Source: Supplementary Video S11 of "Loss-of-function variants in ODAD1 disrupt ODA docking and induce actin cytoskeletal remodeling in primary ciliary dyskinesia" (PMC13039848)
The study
The authors examine patients with primary ciliary dyskinesia (PCD, an inherited disorder of motile cilia) who carry variants in ODAD1, a gene for a component of the complex that docks outer dynein arms on the ciliary axoneme. They study brushed nasal cells, air-liquid interface (ALI) cultures and organoids.

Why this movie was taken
It is one of a set of high-speed recordings of ALI cultures from a healthy control and several patients. This one is from patient PCD-1, homozygous for c.705_706insGCAG. Nasal epithelial cells were differentiated at ALI to Day 24 and filmed in M199 medium just after mucus removal. No drug treatment or rescue is indicated. Single greyscale panel, label-free differential interference contrast, 60x oil objective, 37 °C, stated recording rate 255 frames per second. Scale bar 20 µm. No clock is printed; the file has 2000 frames but only about 500 distinct ones, so frames repeat and the real duration is not stated.

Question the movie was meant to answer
Is there ciliary movement in this culture, and if so, what are its pattern, extent and frequency?

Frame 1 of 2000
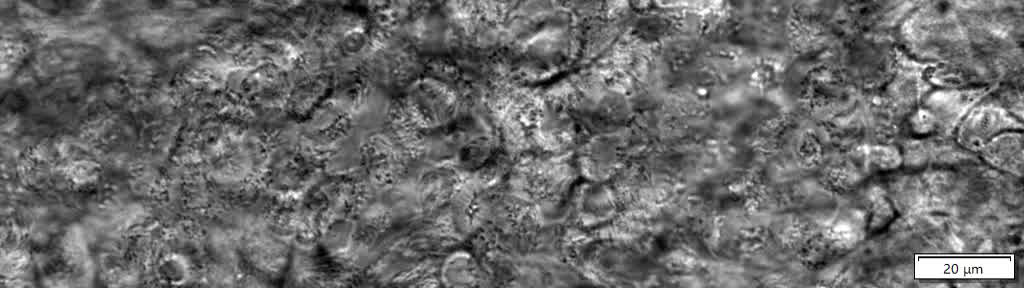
This is a nasal epithelium from patient PCD-1, grown at an air-liquid interface until its basal cells have produced a surface layer that should include multiciliated and secretory cells. A mature multiciliated cell carries a few hundred cilia. In each, dynein arms burn ATP to slide neighbouring microtubule doublets, and the axoneme turns that sliding into bending. Outer arms supply much of the power and set beat frequency, while inner arms mainly shape the bend. ODAD1 belongs to the complex that docks outer arms onto the doublets. The homozygous four-base insertion should shift the reading frame and probably removes functional protein, so cilia could assemble yet lack outer arms. In most other ODAD1 patients, cilia are largely immotile with a few beating stiffly, but some splice variants that leave a partly working protein allow a beat of about 6 Hz [PMC8835943] or below 1 Hz [PMC10651219]. The recording tests which applies here.

The epithelium is a crowded sheet viewed roughly face-on, with rounded cell outlines and finely stippled patches that are probably cilia tips or other apical projections seen end-on. Fine, streaky tufts, clearest along the lower middle, look like cilia lying sideways, suggesting that differentiation has reached ciliation. Smoother cells at the far right may be non-ciliated. The upper left lies out of focus, so its streaks are harder to assign. One frame cannot separate resting cilia from beating ones.

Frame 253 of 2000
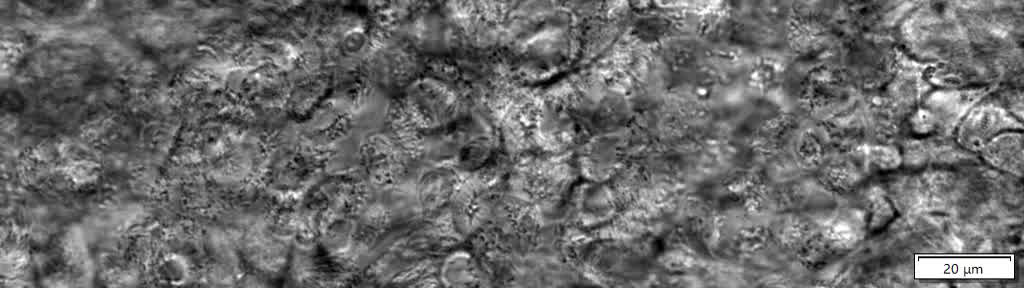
The cilia show no detectable beat over this interval. The sideways-lying tufts along the lower middle keep their lean and outline from frame to frame, and the stippled patches of probable cilia tips keep their pattern. The interval lasts about one second if the file's own frames run at the stated 255 per second. On that timing the healthy control culture of this series beats at about 8 Hz, a normal airway rate; counting only distinct frames at 255 per second would make it beat above 30 Hz. Healthy cells would therefore have completed about eight strokes.

This fits axonemes that assembled but lack docked outer arms, leaving the inner arms unable to drive a full bend, although the movie does not show the arms themselves. What does move is out of focus: material at the upper left, and a dark body at the upper-right edge, slide slowly toward the far left, the dark body by about 0.8 µm. The slide is smooth and one-way, so it is probably loose mucus or debris carried passively rather than ciliary motion.

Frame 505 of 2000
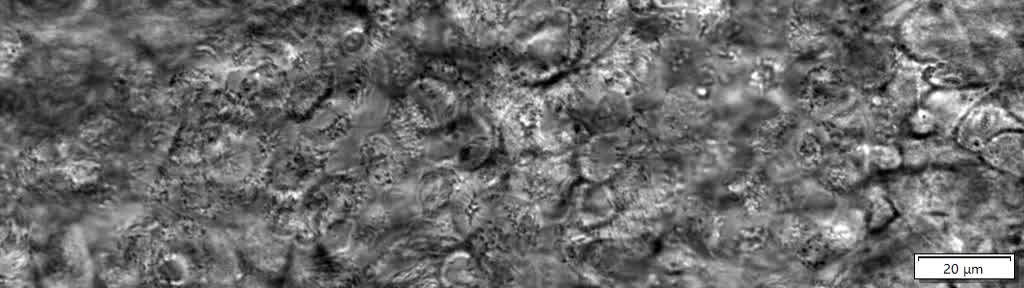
The cilia remain still, with no stroke or flicker visible. The lower-middle tufts keep their lean and the stippled patches keep their pattern, extending the quiet period to about two seconds on the same timing. Healthy airway cilia would have completed some 16 beats, so a slow but full beat now looks less likely too, unless it is well below 1 Hz.

The surface shows neither active bending nor passive rocking by beating neighbours: the small bright granule among the cells right of centre stays with the cells around it, although it may simply be stuck. The out-of-focus material keeps sliding toward the far left without any back-and-forth, and the rounded dark body at that edge fades as it shifts toward the border of the field. The dark body at the upper-right edge advances another 0.8 µm or so. That is far too steady to be a beat, and is probably residual flow or loose mucus after the wash. The ciliary stillness still fits loss of outer-arm docking, but cannot by itself identify the missing arm.

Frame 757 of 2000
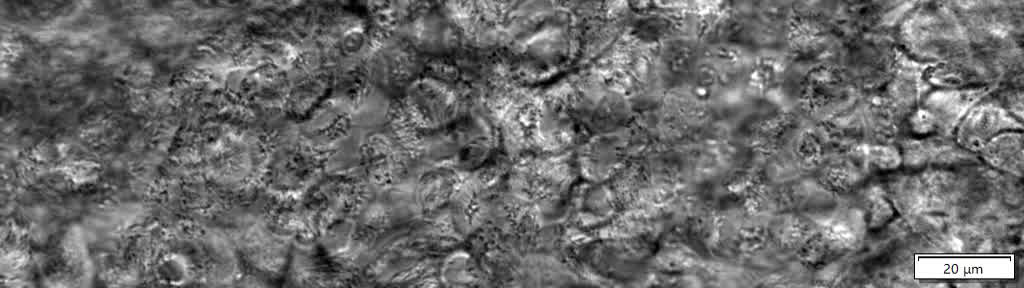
The cilia are still not beating, and the quiet period now reaches about three seconds on the same timing. The lower-middle tufts hold their lean, the stippled patches of probable tips keep their pattern, and the in-focus cell borders stay in register. A healthy culture would typically have completed more than 20 beats by now. The stillness also spans the whole in-focus sheet, with no cell or patch showing residual motion. That argues for a defect shared by all the ciliated cells rather than a few damaged ones.

Missing outer arms remain the likely cause. The control culture of the same series beats across much of its field, so the general filming approach does not by itself stop cilia, but poor health of this culture or residual mucus holding its cilia could still look similar. Loose material does seem to be present: out-of-focus texture at the upper left and beside the lower-middle tufts keeps creeping toward the far left, and a dark gap between cells there is slowly being lost. The creep never reverses, so it is not evidence of beating.

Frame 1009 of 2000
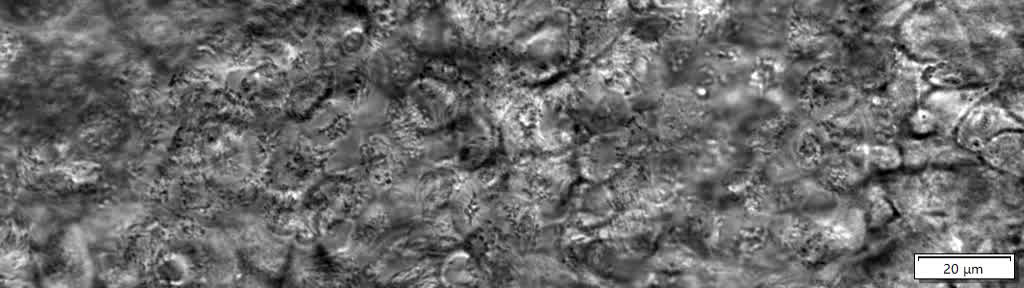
The cilia remain immotile through about four seconds on the same timing. The lower-middle tufts keep their lean and the end-on patches keep their stipple, so even a full beat near 0.5 Hz should by now have carried the cilia visibly out of position. No measurable beat frequency or stroke pattern can be assigned to this culture so far.

A beat requires dyneins on opposite sides of the axoneme to take turns pulling. The fixed lean shows no such switching producing a visible bend, which fits inner arms alone being too weak to start the cycle. Trembling smaller than about 0.1 µm could still escape notice. In this state the cilia would not propel mucus, leaving the patient's airway to rely largely on coughing and nose-blowing. The out-of-focus material does slide, and the dark body at the upper-right edge gains about 1 µm toward the far left. With no cilium beating beneath it, this is probably passive drift rather than ciliary transport.

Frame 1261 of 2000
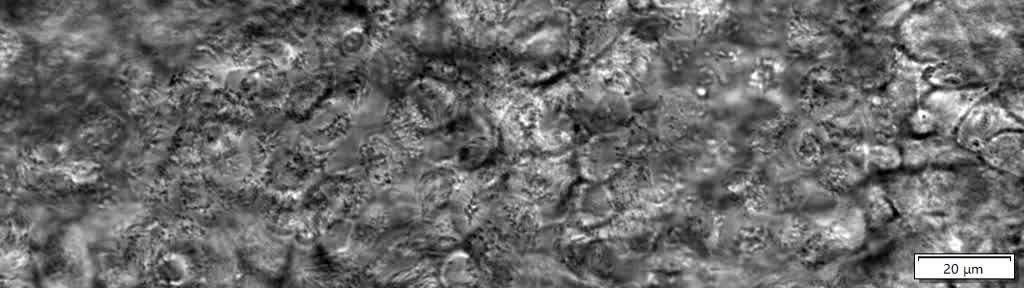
The cilia stay immotile through about five seconds on the same timing. The lower-middle tufts keep their lean and the end-on patches keep their stipple, with no cell starting even an isolated stroke. Intermittent beating, with pauses of a few seconds, therefore becomes less likely, though longer pauses are not excluded.

The system still looks like one in which cilia were built but the motor cycle does not start. Outer-arm loss remains the probable cause given the genotype. Cilia that had run short of ATP would also stand still, and this label-free view cannot tell the two apart; adding ATP to permeabilised cilia, or staining for an outer-arm dynein such as DNAH5, could. In the out-of-focus far left, the rounded, stippled cell holds its position while blurred streaks slide past it. The dark body at the upper-right edge moves a little over 1 µm, so loose material is probably drifting over a surface whose cilia do not drive it.

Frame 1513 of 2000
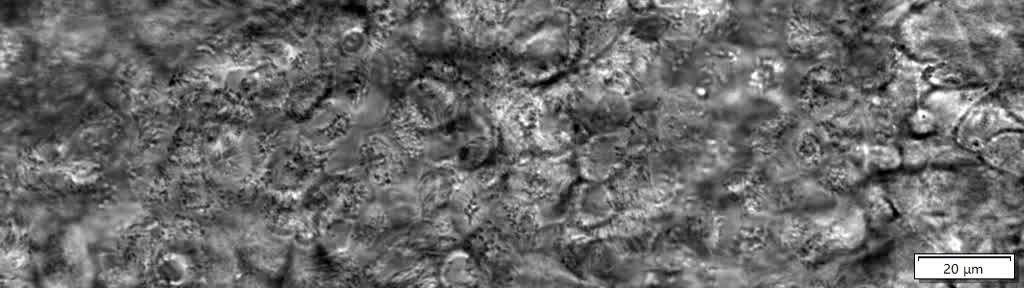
The cilia remain immotile, now through about six seconds on the same timing. The lower-middle tufts keep their lean, the end-on patches keep their stipple, and in-focus cell borders stay in register, so no cell has begun to beat or been tugged by one that has.

Such uniform stillness is what an inherited fault in every axoneme would produce. The insertion falls after codon 235 of roughly 670, so the shifted message is probably destroyed or makes a protein cut short within its coiled-coil region. Either could leave outer arms without a dock even if the cell still makes the dyneins themselves. That step is inferred from the genotype, not visible here. Beside the out-of-focus cell at the far left, a thin dark border becomes visible as blurred material keeps sliding past; the cell itself stays in place. In the lower middle the dark gap has nearly gone while a dark edge grows along the opposite side of the same blurred body. These are slow, one-way shifts, not beating.

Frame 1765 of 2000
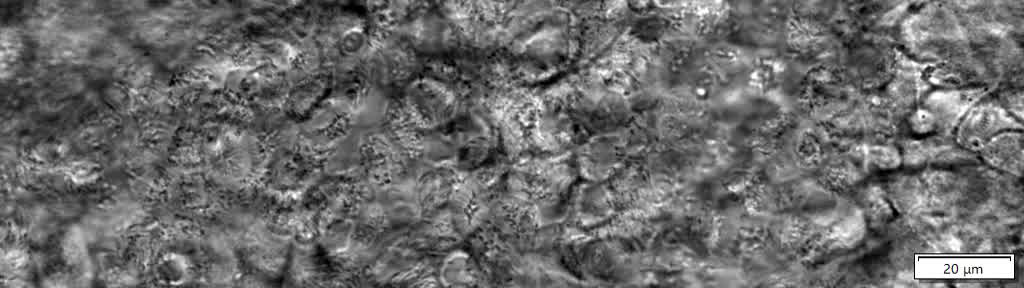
The cilia stay immotile through about seven seconds on the same timing. The lower-middle tufts keep their lean and the end-on patches their stipple, so nothing in the in-focus sheet supports even a weak, stiff flicker large enough to resolve. For this field, the pattern is static, the extent covers every recognisable ciliated patch, and no beat frequency can be measured.

This sits at the immotile end of what other ODAD1 patients show; even the beat of 0.78 Hz reported in one of them [PMC10651219] should have come round several times. Inner arms and the central pair are usually preserved when outer-arm docking fails, so these axonemes probably still hold some motors that produce no visible bend. Electron microscopy would be needed to confirm that. The out-of-focus material still creeps toward the far left, but the dark body at the upper-right edge now covers only about 0.5 µm in the interval, half its earlier pace or less. Such slowing is what a settling current or relaxing mucus might do.

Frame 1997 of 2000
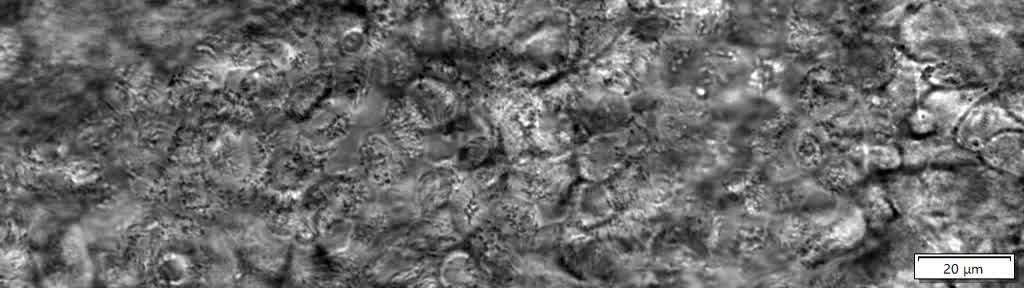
The cilia remain immotile to the end of the recording, just under eight seconds on the same timing, when healthy cilia beating near 8 Hz would have completed some 60 strokes. The lower-middle tufts still keep their lean and the end-on patches their stipple. The only motion is the slow, one-way slide of out-of-focus material, which has carried the dark body at the upper-right edge about 6.5 µm in all while the cells in focus moved less than 0.3 µm.

For this field, the answer is no visible ciliary movement: static pattern, no recognisable in-focus patch spared, no measurable frequency. Warm, glucose-containing M199 makes simple cooling or fuel shortage less likely, though not impossible. The most probable explanation is still that the ODAD1 insertion leaves outer arms undocked, and the remaining motors cannot start a bend. The movie shows the loss of function, not its molecular cause. The control culture's vigorous beat supports a defect in this culture; linking it to ODAD1 would need outer-arm staining and ideally restored beating after ODAD1 is resupplied.

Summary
Multiciliated airway cells normally move mucus by bending hundreds of cilia each. Dynein arms slide the axonemal doublets, with outer arms, docked by a complex containing ODAD1, supplying much of the power. This patient's homozygous insertion should shift the reading frame and probably leaves outer arms undocked.

The nasal cells have apparently built cilia by Day 24, seen as leaning tufts and stippled tips. From frame 1 to 1997, just under eight seconds if the file's own frames run at 255 per second, these cilia show no stroke, coordinated wave or resolvable flicker. That timing is supported by the control culture of the same series, which then beats at about 8 Hz; the shorter reading of about two seconds would make it beat above 30 Hz. In-focus cells and the bright granule drift together by less than 0.3 µm.

The field is not unchanging, however. Out-of-focus material at the upper left, in the lower middle and at the right-hand corners slides or reshapes slowly and mostly toward the far left; one dark body covers about 6.5 µm. The slide never reverses, so it is not beating. It is probably loose mucus or debris drifting over a surface whose cilia do not drive it.

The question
The movie answers for this field: no ciliary movement is detectable in the in-focus sheet. The pattern is static, the extent takes in every recognisable ciliated patch, and no frequency can be given. The beat that fills much of the control recording is absent here across consecutive distinct frames, not only at widely spaced samples. A side-to-side flicker of about 0.1 µm at normal beat rates would have been noticed in most focused patches; anything smaller, or hidden in the blurred upper left, remains unresolved. The culture labelled with the same variant in Video S15 is equally still.

Slow beating is also unlikely. One ODAD1 patient's cilia beat at 0.78 Hz [PMC10651219], which would give about six strokes here, and the tufts show none. The movie does not show that ODAD1 loss is the cause; outer-arm staining and rescue would be needed.

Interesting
Sliding without beating: blurred material moves steadily at up to about 1 µm per second while the cilia in focus stand still. It may be residual mucus, a settling current after the wash, or loosely attached cells relaxing. Confidence is high that it moves, low on what it is. Tracer beads in the medium and a focus series would show whether fluid or a mucus sheet is moving, and at what height.

Varied tuft direction: neighbouring tufts seem to lean differently. Cilia that generate no flow may fail to refine their alignment, as reported in other ciliated tissues, but resting cilia could simply have been pushed over during mucus removal. Confidence is low. Basal-foot orientation, by electron microscopy or paired basal-body markers, could be compared with control and rescued cultures.

Uneven ciliation: the cells at the far right look smooth, while most of the sheet is stippled. They may be secretory or immature, or their cilia may lie outside the focal plane. Confidence is moderate that the surface differs, low on cell identity. A focus series plus acetylated tubulin, FOXJ1 and MUC5AC staining would test this.

